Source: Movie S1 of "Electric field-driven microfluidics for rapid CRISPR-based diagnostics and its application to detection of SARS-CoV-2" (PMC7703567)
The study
The authors use isotachophoresis (ITP), in which an electric field acts on molecules at the boundary between a fast-ion and a slow-ion buffer, to handle nucleic acids and CRISPR–Cas12 reagents in a glass microfluidic chip. There are no cells in the channel.

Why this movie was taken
It is a visualization experiment for the CRISPR step. The mixture holds LbCas12a complexed with a Cy5-labelled guide RNA (red; Cas12 in molar excess to limit free guide), unlabelled double-stranded Mtb target DNA, and a FAM-labelled single-stranded DNA reporter (green; its quencher is separated when the reporter is cut). The channel is 90 µm wide and 20 µm deep. Filter cubes for green and far-red were switched by hand during the recording, so the displayed colour depends on the filter in use. Epifluorescence, white LED, 10× objective. Scale bar 100 µm. No clock is visible in the first and last frames; the frame interval is not stated.

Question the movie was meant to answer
How do the Cas12–guide RNA complex and the DNA reporter move and distribute in the channel under the electric field?

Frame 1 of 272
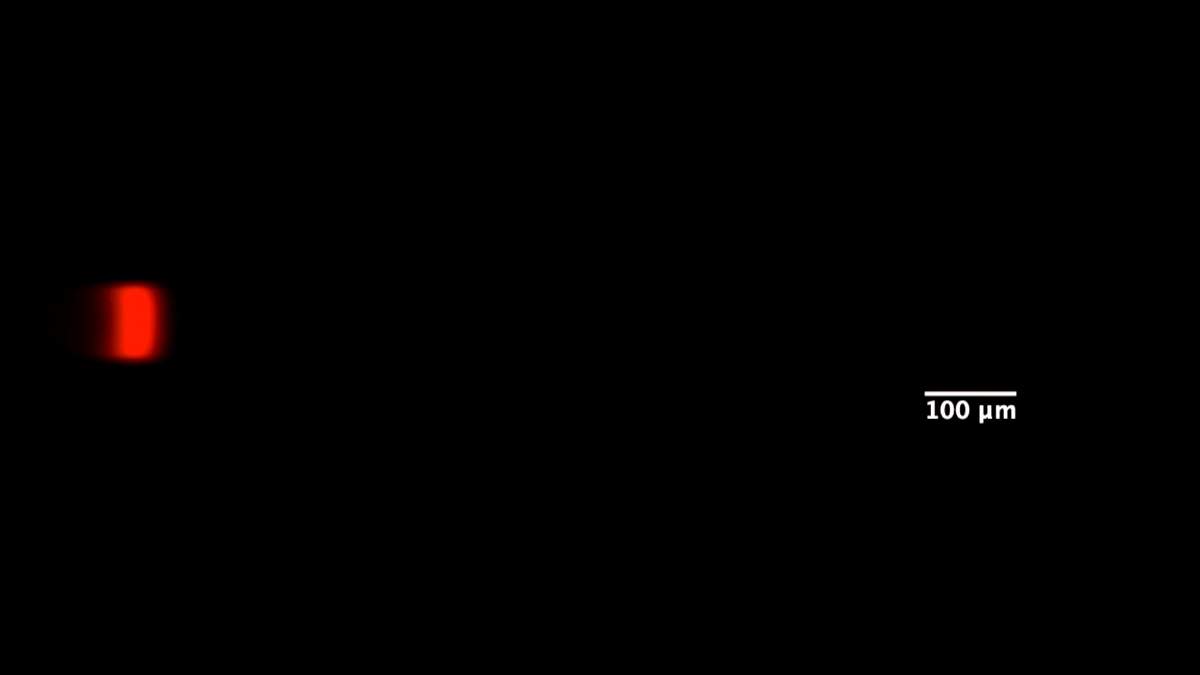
The system is a CRISPR detection reaction without cells, driven by an electric field. LbCas12a holds a Cy5-labelled guide RNA; when the guide pairs with matching Mtb double-stranded DNA, Cas12a is known to cut that target and then, with its nuclease site left open, to shred nearby single-stranded DNA. The FAM reporter is such a strand, and cutting frees its dye from the quencher. In isotachophoresis, anions with mobilities between those of the leading and trailing buffer ions collect at the moving boundary. Nucleic acids do this readily; Cas12a alone might not, but bound RNA probably gives the complex enough negative charge. The experiment asks whether enzyme and reporter are carried and concentrated together, since co-focusing should speed their encounters.

Here the guide RNA is already focused: Cy5 fills a compact zone roughly 50 µm long across the channel's width, with little signal ahead and a fainter tail on one side. The tail probably marks the trailing side, with guide-bearing species that focus less tightly, although one frame cannot show direction. Cy5 reports guide, not protein, but excess Cas12a makes most of it likely complexed. The far-red filter is in use, so reporter location and cleavage cannot yet be judged.

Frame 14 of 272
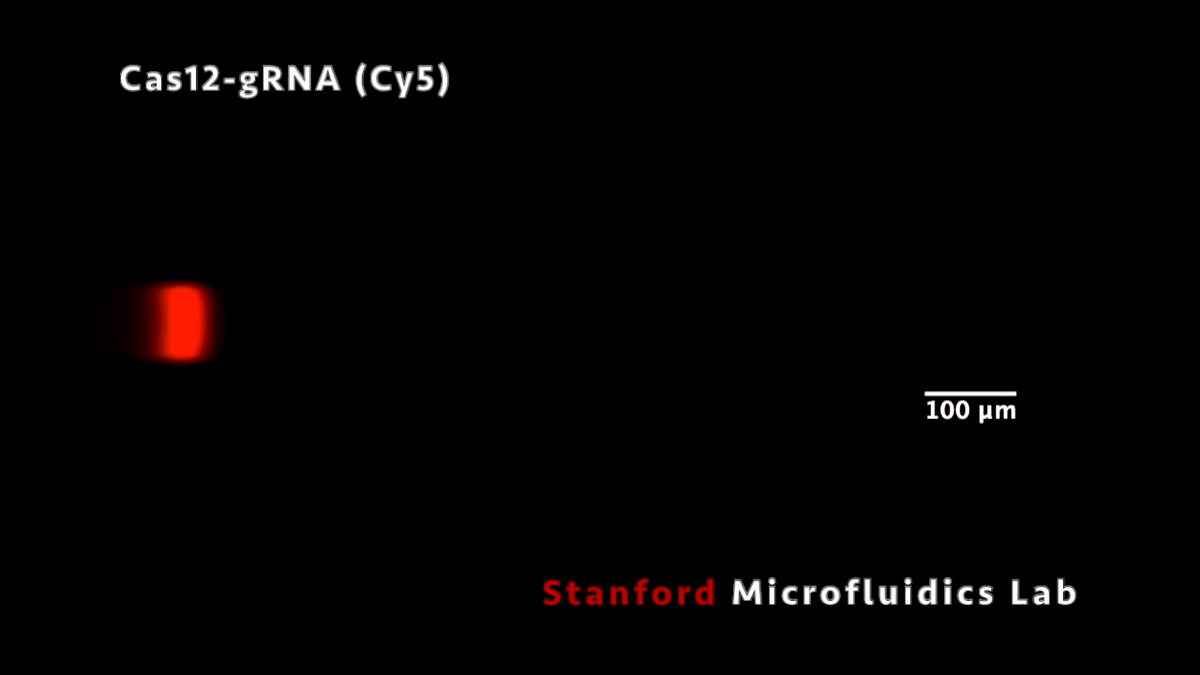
The ITP boundary is carrying the focused guide RNA down the channel as one packet. The Cy5 zone advances about 50 µm, away from its faint tail, at a constant average of about 4 µm per frame. It does so in equal steps of roughly 10 µm separated by two or three identical images, so the short stillness at the start is a repeated camera image, not a delay in the chemistry. The motion confirms that the tail is on the trailing side.

The zone keeps its length and sharp front as it travels, which fits ITP self-sharpening: complexes that diffuse into the leading buffer meet a weaker field and are overtaken by the boundary, while those that fall behind meet a stronger field and are driven back. The lasting tail suggests that this restoring pull is weaker for some guide-bearing species, perhaps complexes with mobility close to that of the trailing ion. Continued accumulation cannot be judged because the core looks saturated. Only Cy5 is being imaged, so target recognition and reporter cutting remain unseen.

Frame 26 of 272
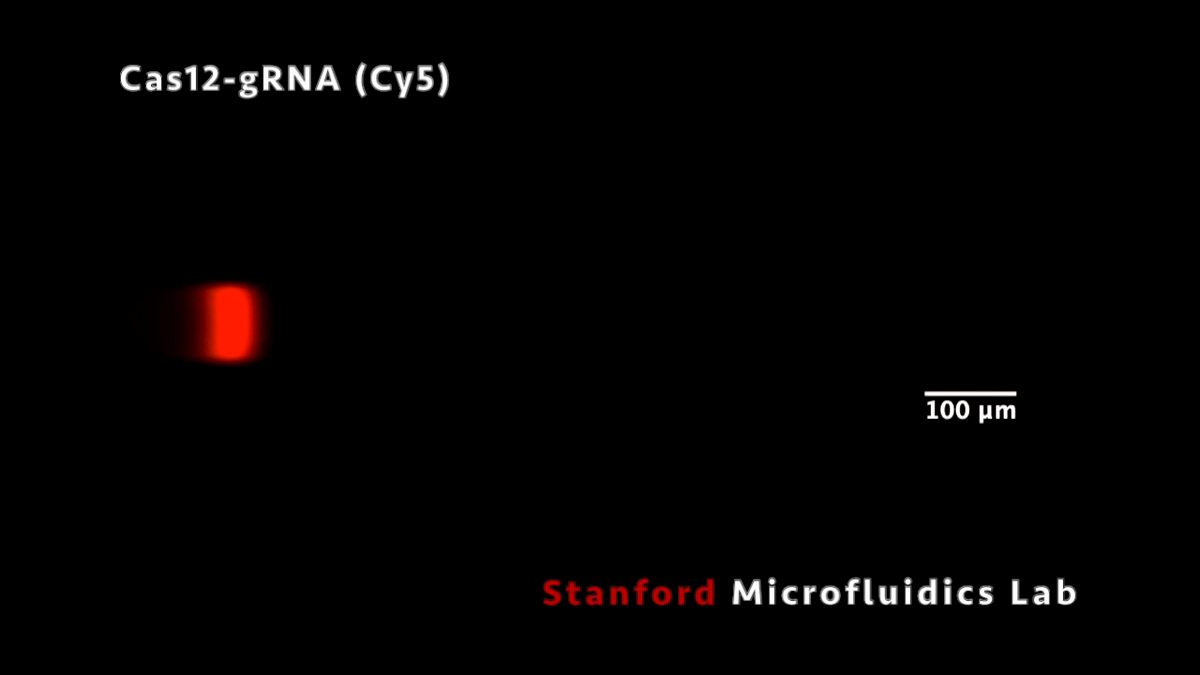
The ITP boundary is in steady transport, carrying the focused guide RNA, and presumably the Cas12a bound to it, about 50 µm further along the channel. Each new camera image puts the Cy5 packet the same distance, about 10 µm, ahead of the last. In ITP this speed is set by the leading ion's migration rather than by the complex's own mobility (PMC5585209), so a constant rate suggests steady current.

The packet neither spreads nor visibly tightens, as expected when the field's restoring pull balances diffusion and flow-driven dispersion. The tail also keeps pace at roughly the same length. Guide-bearing species slower than the trailing ion would be left progressively further behind, so most of the tail is probably weakly focused material still held by the boundary, although a constant turnover of slow species could look similar. There is still no FAM view to show whether the reporter shares this zone or is being cut.

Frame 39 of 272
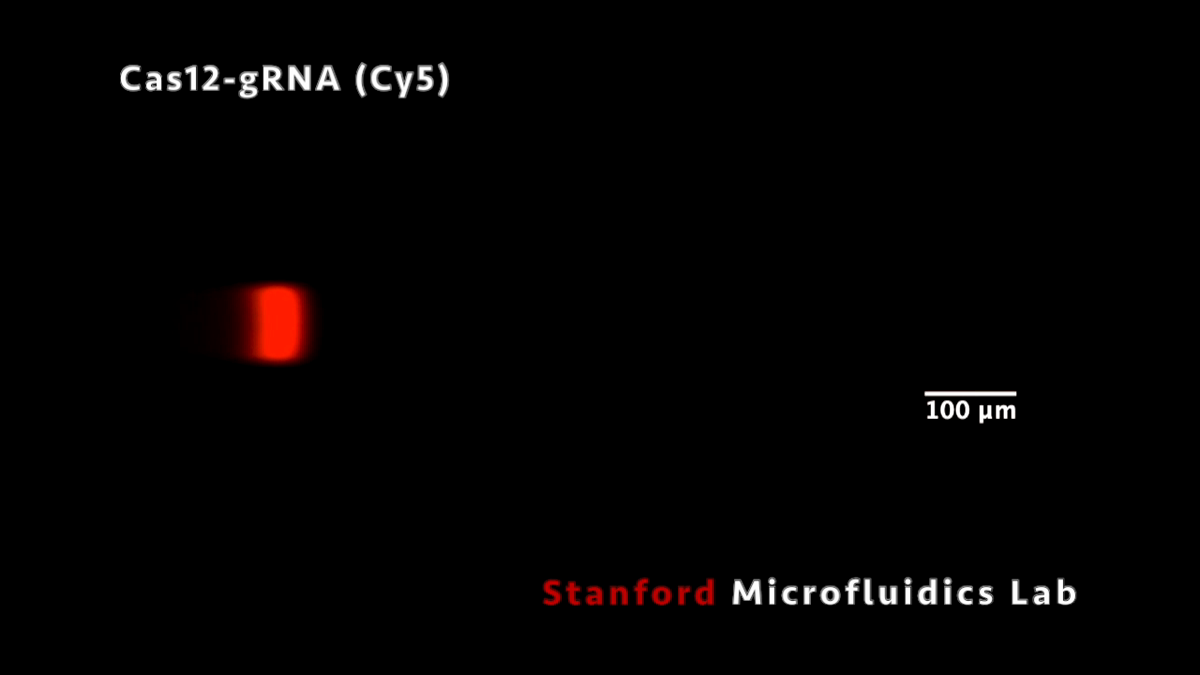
The ITP boundary continues in the same steady state, carrying the focused guide RNA another 50 µm or so at an even pace. The Cy5 packet and its trailing tail keep their length, so the balance between electric focusing and dispersion has not shifted.

The packet's shape hints at what opposes focusing. Its front is rounded near the side walls and its rear edge is slightly concave, so guide RNA at mid-channel sits a little ahead of that near the walls. Electroosmosis along negatively charged glass runs against migrating anions, and its mismatch across the two buffers can set up a recirculating flow that holds back molecules near the walls. That is a probable cause, though a shallower channel near its sides could also round the front. Such flow would stir complexes within the zone as well as broaden it. Cas12a's encounters with target and reporter are still not reported by this Cy5 view.

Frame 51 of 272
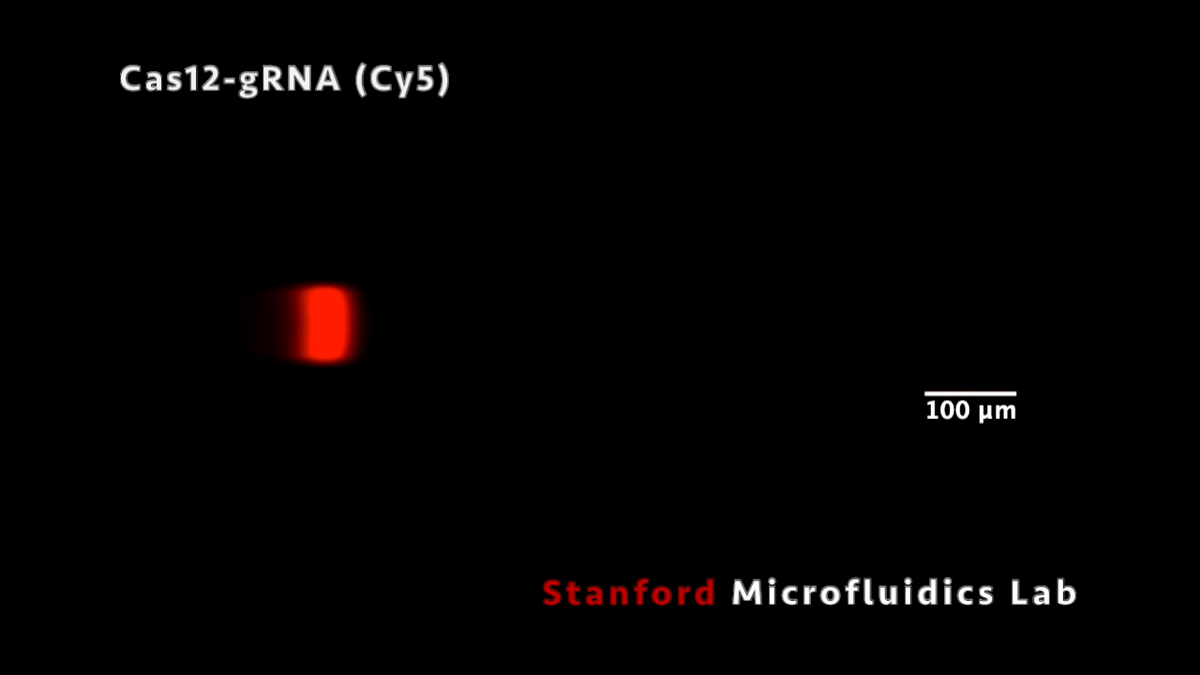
The ITP boundary keeps the guide RNA in the same steady transport, advancing the Cy5 packet about another 50 µm. Over the whole view so far the packet at half brightness has lengthened only slightly, from about 50 to 55 µm, and its tail has brightened by about a third. Brighter illumination toward the middle of the field would do both, because a brighter zone crosses the display's limits further out; guide still accumulating at the boundary is the alternative. Neither change looks like loss of focusing.

The rounded front and slightly concave rear persist at this new position, so a local irregularity in the channel is an unlikely cause. Recirculating flow or the channel's cross-section, both of which would act all along its length, remain possible.

The guide RNA also shows no split into separate bands. Free guide and the bulkier Cas12a-bound guide should differ in mobility, but both can share one focused zone if their mobilities lie between those of the leading and trailing ions. A single packet therefore fits intact complexes without proving that Cas12a is still bound, and saturation could hide structure in the core. Reporter position and cutting remain unseen.

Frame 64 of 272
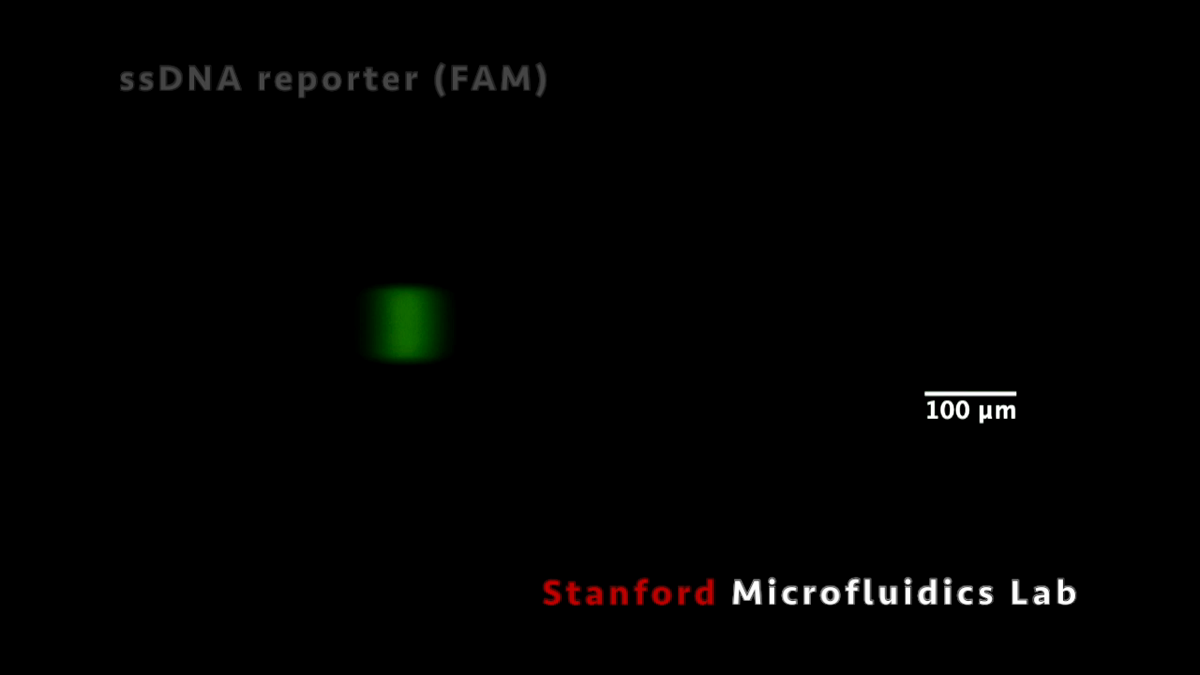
The ITP boundary also focuses the FAM-bearing reporter: it appears as one compact zone across the channel, with no visible FAM ahead or behind. Short single-stranded DNA is strongly negative, so intact reporter and its dye-bearing fragments can both gather here. FAM implies that some dye is unquenched, probably through Cas12a cutting, though incomplete quenching of concentrated intact reporter could contribute.

The reporter spreads almost evenly fore and aft, without the guide RNA's trailing tail. FAM peaks at less than half the display's range, however, so a tail as faint as the guide's could fall below what is shown.

Co-focusing is likely but not yet shown. The FAM zone lies about 60 µm ahead of the last Cy5 packet, some 35 µm farther than steady transport predicts for the frames elapsed. Recording time lost during the filter change probably explains much of this, but a reporter peak that leads the guide's remains possible. Loss of Cy5 follows the switching, so it does not measure loss of guide, and FAM brightness in a different filter cannot be compared with it.

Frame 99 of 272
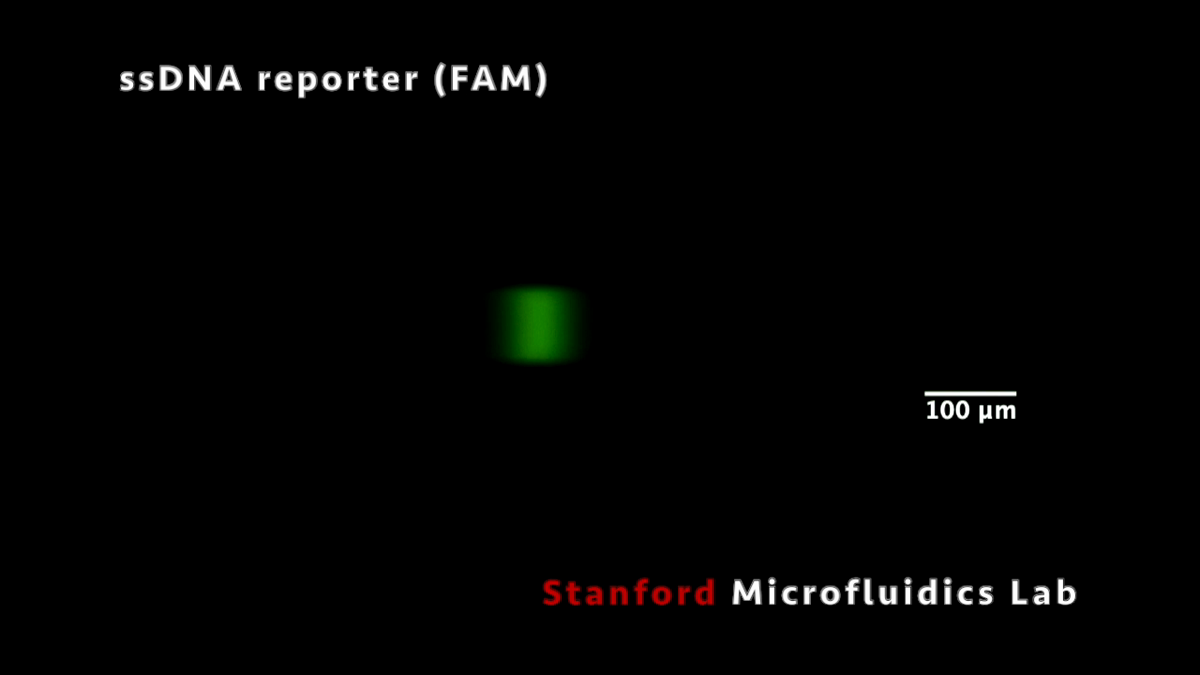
The ITP boundary carries the reporter steadily down the channel, and its speed supports a shared front with the Cas12a–guide complex. The FAM zone covers about 145 µm at an even pace, matching the Cy5 packet's roughly 4 µm per frame. If frame timing is the same under both filters, matching speeds fit one boundary setting the pace, though they cannot exclude a small fixed offset between the species.

The zone stays compact and nearly symmetric, about 55 µm long at half brightness, still without a visible trailing tail. Reporter DNA and its FAM-bearing fragments are therefore probably held more firmly than some guide-bearing species, although FAM is dim enough to hide a faint tail.

FAM rises gradually, by about 15%. Continued cutting by activated Cas12a or further dye accumulation could cause this. Uneven illumination along the channel is likelier, because the guide's tail, whose Cy5 has no described quencher, also brightened while the packet moved toward the middle of the field.

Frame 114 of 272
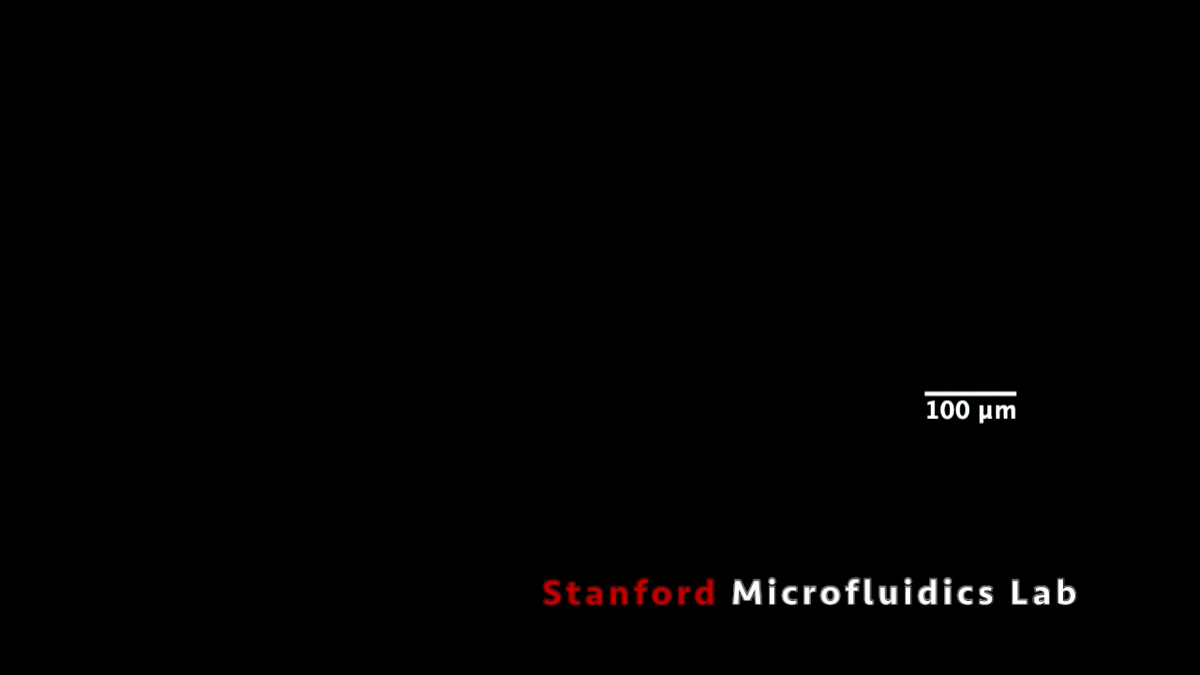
The ITP boundary keeps carrying the reporter DNA forward at the same roughly 4 µm per frame, and the FAM zone covers about 50 µm, still compact and symmetric, before it goes dark. Electric focusing was therefore intact for as long as the reporter could be seen.

The reporter has probably not been lost or re-quenched. Cas12a's cut permanently separates dye from quencher, and escaping fragments should have left a spreading smear. Instead, FAM holds steady, then dims across the whole zone and vanishes within about five frames without broadening or slowing. A filter change or fade explains this better than chemistry or gradual bleaching.

Before the loss, FAM shows no clear further rise. That gives no new support for ongoing cutting or accumulation as the cause of the earlier slight increase, though the interval is short. The current dark frame says nothing about the molecules, and whether guide RNA and reporter share one zone remains open.

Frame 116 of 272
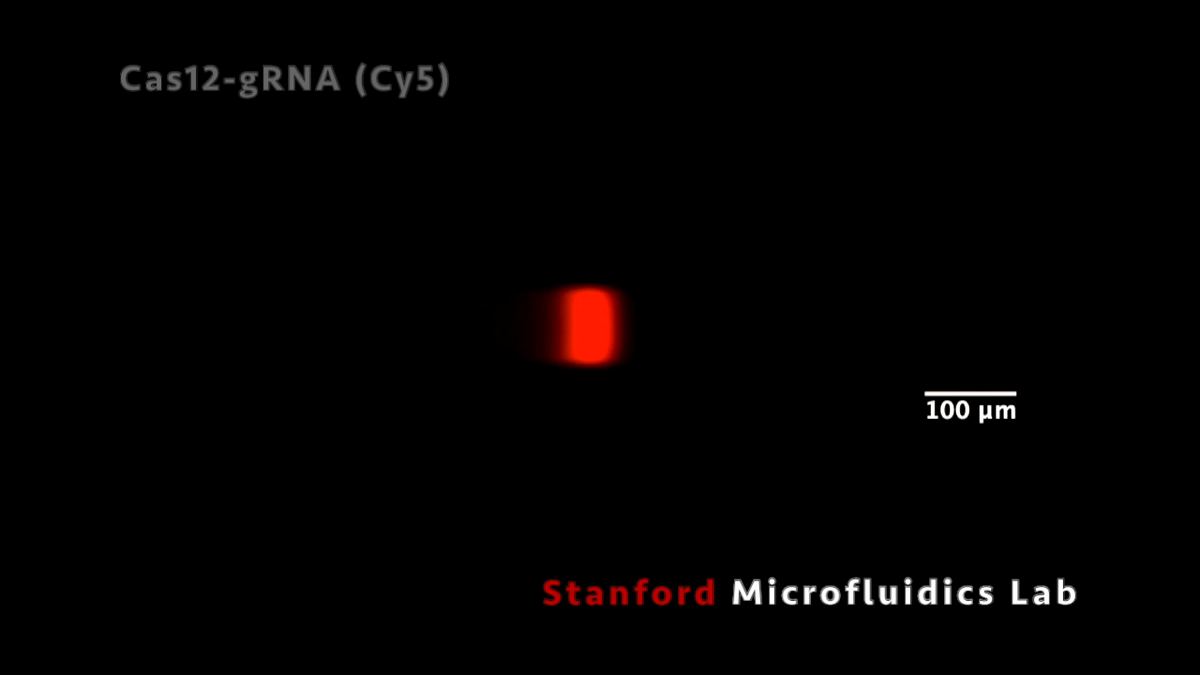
The ITP boundary has kept the guide RNA focused throughout the period when only the reporter was imaged. Cy5 returns as a compact packet of roughly 60 µm spanning the channel, at almost the same place as the last FAM zone. Its appearance at full brightness within one frame is a filter change, which supports the reading that FAM's disappearance was not chemical.

That close match hides a likely offset. The boundary should have moved on by about 20 µm since the last FAM image, yet the guide's core lies only about 5 µm beyond it. Even if no recording time was lost in the switch, the guide's peak sits about 15 µm behind where the reporter's should now be; lost time would make the lag larger. A sideways image shift between filter cubes could mimic it. A bulky Cas12a complex with lower mobility than short DNA would probably sit nearer the trailing buffer. With both zones about 55 to 60 µm long, they should still overlap over most of their length.

The guide's trailing tail is back, about as long as before, and the front is still rounded near the walls. The two labelled species probably distribute differently, although dim FAM could still hide a faint tail.

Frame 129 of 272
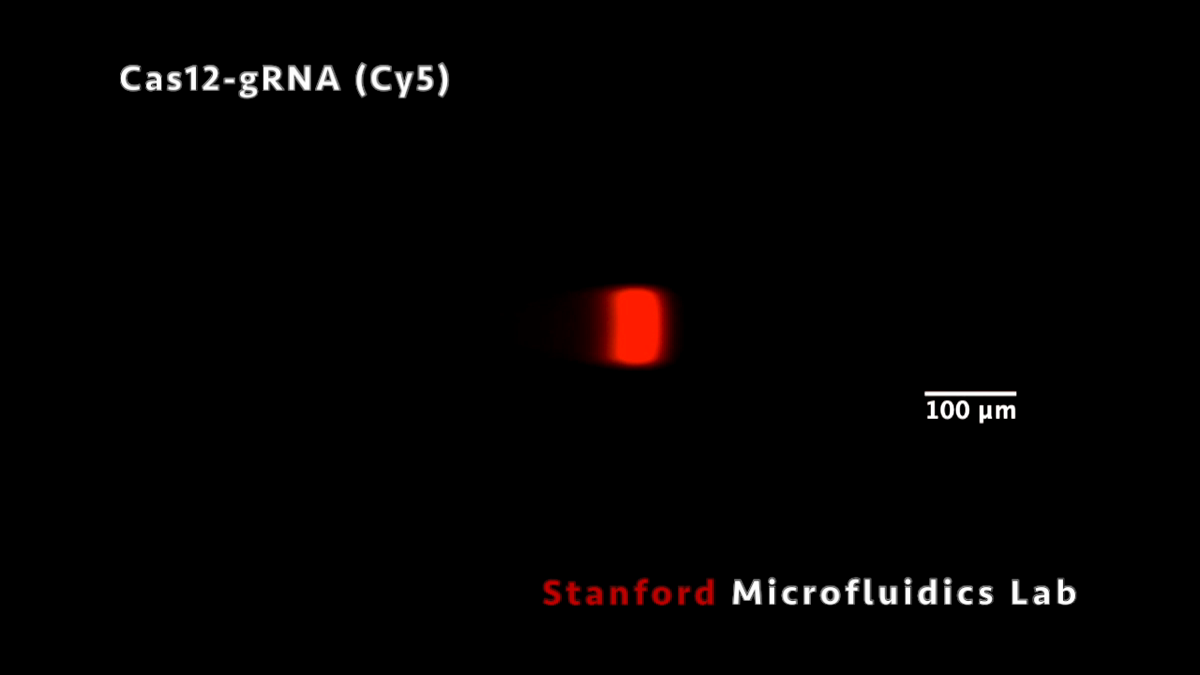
The ITP boundary keeps up the same steady transport, carrying the guide RNA about 50 µm further at about 4 µm per frame, with no visible change in the packet's length, its rounded front or its trailing tail. The Cy5 packet advances by the same 10 µm per new image as before, so changing filters did not disturb the field.

The lasting tail may reflect differences in charge. Cas12a bound only to guide should carry less negative charge than complexes that have also captured the Mtb target DNA, so target-free complexes might focus more weakly and trail. This is a guess, because the target is unlabelled and Cy5 cannot distinguish the two states. Nor can the persistent packet show how active Cas12a is: its activated nuclease is known mainly for cutting single-stranded DNA, and reporter cutting is not imaged here.

